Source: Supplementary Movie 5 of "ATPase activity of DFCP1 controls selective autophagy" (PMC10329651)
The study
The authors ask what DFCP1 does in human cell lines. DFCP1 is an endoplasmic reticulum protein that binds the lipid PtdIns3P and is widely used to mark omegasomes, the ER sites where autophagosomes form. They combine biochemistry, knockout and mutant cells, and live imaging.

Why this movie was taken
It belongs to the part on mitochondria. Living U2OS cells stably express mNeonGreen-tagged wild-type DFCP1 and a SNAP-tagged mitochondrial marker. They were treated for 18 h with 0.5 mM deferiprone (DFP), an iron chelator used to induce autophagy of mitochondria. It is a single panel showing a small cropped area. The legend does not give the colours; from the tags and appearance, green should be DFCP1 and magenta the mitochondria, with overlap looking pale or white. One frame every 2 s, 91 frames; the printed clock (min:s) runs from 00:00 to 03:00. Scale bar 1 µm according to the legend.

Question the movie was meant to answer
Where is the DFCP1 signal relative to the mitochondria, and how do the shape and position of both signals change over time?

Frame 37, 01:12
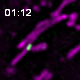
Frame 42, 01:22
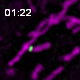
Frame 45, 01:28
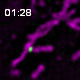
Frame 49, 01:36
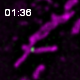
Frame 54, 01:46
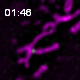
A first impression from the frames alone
A mitochondrial bud at a constricting DFCP1 site becomes an ordinary-looking long tubule instead of a compact enclosed cargo. Seen: the bud is a short oval with a weak DFCP1 rim at 00:44-00:56. After DFCP1 condenses at its base (01:10-01:12), the bud narrows, lengthens to roughly twice its reach, loses its visible coat, bends freely, and its tip repeatedly meets other mitochondria (02:08, about 02:26-02:34, 02:56-03:00). Known: a sealed autophagosome has a double membrane that should block direct mitochondrion-to-mitochondrion contact, and its cargo is usually compact. Inference: three readings compete. The phagophore may be open or abandoned, so the cargo escapes. A DFCP1-free phagophore may remain as an unlabelled sleeve near the base. Or the omegasome site may generate a tubular branch that motors then extend. The authors' engulfment reading and an aborted attempt predict different fates.

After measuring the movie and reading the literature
Mitochondrial bud lengthens as its omegasome disappears
In one event, filmed as an example of a mitochondrial piece being engulfed for recycling, the bud lengthens steadily from about 0.9 to 2.9 micrometres while the DFCP1 ring at its neck closes and fades, and it comes apart from the parent only in the last frame, as an ordinary-looking tubule; whether it escaped engulfment is untested.

What could not be tested comes first. This movie has no phagophore marker, acid-sensitive reporter, photoactivation or depth series, so it cannot show whether the bud was sealed, escaped, or shared matrix with its parent. The finding is one event; the only other mitochondria movie did not repeat it.

What is seen is solid. At about 00:40 a short, broad bud emerges beside a DFCP1 ring, wearing a faint DFCP1 cap. The authors present it as a fragment engulfed by the phagophore. It then lengthens from about 0.9 to 2.9 um, almost linearly at 22 nm per second in the main phase, slowing later and stopping by about 02:40, and slims to the width of an ordinary mitochondrion. The cap begins fading before frame 37 and is close to background by 01:45; the neck spot shrinks and follows. Separation from the parent appears only in the last frame.

The summed mitochondrial signal in the bud rises 2.5-fold, or 2.1-fold by density times length. A sealed package would not gain content, so the likeliest reading is that material kept entering past the closing DFCP1 neck. Three results hold this back. The bridge to the parent (minimum 88-116) is no stronger than the optical bridge at places where the tip merely touches neighbours (72-112), so the bridge alone does not prove an open neck. The same content measure drifted about 20% on a free piece in Movie 6. And the early bud looks faintly hollow in some frames, so some tube may have been folded or tilted; the dip is small and intermittent. I put continued entry at 0.6.

The reader's stronger hints are weaker. Tip meetings are contacts in projection; the main neighbour leaves again, and only an 11% content rise spans those frames. 'Escape' cannot be told from a phagophore that lost DFCP1 and went on growing as a sleeve; finger-like phagophores are described. Tubulation at ER contacts is also possible, though described as rapid.

Fig. 5e shows the lengthening to 100 s without comment and omits the last 80 s; the release statement rests on Fig. S10a. Of the papers I opened, the source and the DFCP1-LC3 mitophagy study PMC6739445 come nearest; neither, in the passages read, describes cargo growing while its omegasome closes. My search was limited. The safe conclusion: in this example, DFCP1 constriction was probably not the moment of cargo closure, and the printed panels leave out how the event ended.

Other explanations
1. Unfolding, or swing into focus, of tube already there. FOR: wide early bud, faint hollow or two strands at f23, 29, 33, 34, 38, higher early density. AGAINST: dip small and absent in most frames, in-plane content more than doubles, growth linear for a minute. 0.25.
2. DFCP1-free phagophore elongating round the tube (finger-like mitophagosome). FOR: finger-like phagophores holding mitochondria are described; tube separates at f91; distal green stays slightly above other mitochondria. AGAINST: parent-like width, 2.9 um, bends freely. Not testable without LC3.
3. Motor-driven mitochondrial tubulation at an ER contact. FOR: such tubules arise mainly at ER contacts. AGAINST: described as rapid extension and retraction; here 22 nm/s, none retracted; early DFCP1 cap. About 0.12.
4. Separate mitochondrion passing beneath. A fragment docks at f16; a dot is later seen left of the parent while the bud is right (identity inferred). Base contact for about 2 min and co-movement argue against it, but base minima do not exclude contact. 0.1.
5. Fusion with neighbours supplies length. Growth precedes first contact (f62); at most the 11% rise across f74-80 could come from it. 0.05.

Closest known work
NEAREST: PMC10329651 (source; opened): same event read as engulfment; lengthening visible in Fig. 5e, not discussed. What is left as new: the measured growth in length and content while DFCP1 leaves, and the fate after 100 s.
PMC6739445 Zachari 2019 (opened passages): DFCP1+LC3 imaging of ivermectin mitophagy of separated fragments; smooth LC3 engulfment, discontinuous omegasome engagement; no growing attached cargo in passages read.
PMC7478960 (opened passages): mitochondrial tubulation mostly at ER contacts; same geometry, no omegasome or coat, rapid.
PMC10998583 (opened passages): a tail tubule extends then disconnects, ER at the site; same end result, no DFCP1.
PMC11135841 (opened): finger-like phagophores that can hold mitochondria; supports the sleeve rival.
PMC10472865 (opened passages): mitochondrial protrusions into acidic dots; different compartment.
PMC10761139, PMC9562894, PMC6393429, PMC11555699: title/opening only. Drp1-independent mitophagy-bud work (recalled, a lead only) was not retrieved by a check.

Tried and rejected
Bleaching as cause of coat loss (unrelated puncta stay bright). Stretching at constant content (content more than doubles). Tip fusion as main source of length (growth precedes contacts). A clean hairpin (dips small, intermittent). Base continuity as proof of an open neck: dropped, because touches at the tip give overlapping minima. Contact-frame lengths discarded; first mask could clip frames 71-73, revised in a check. Fragment tracking failed after docking.

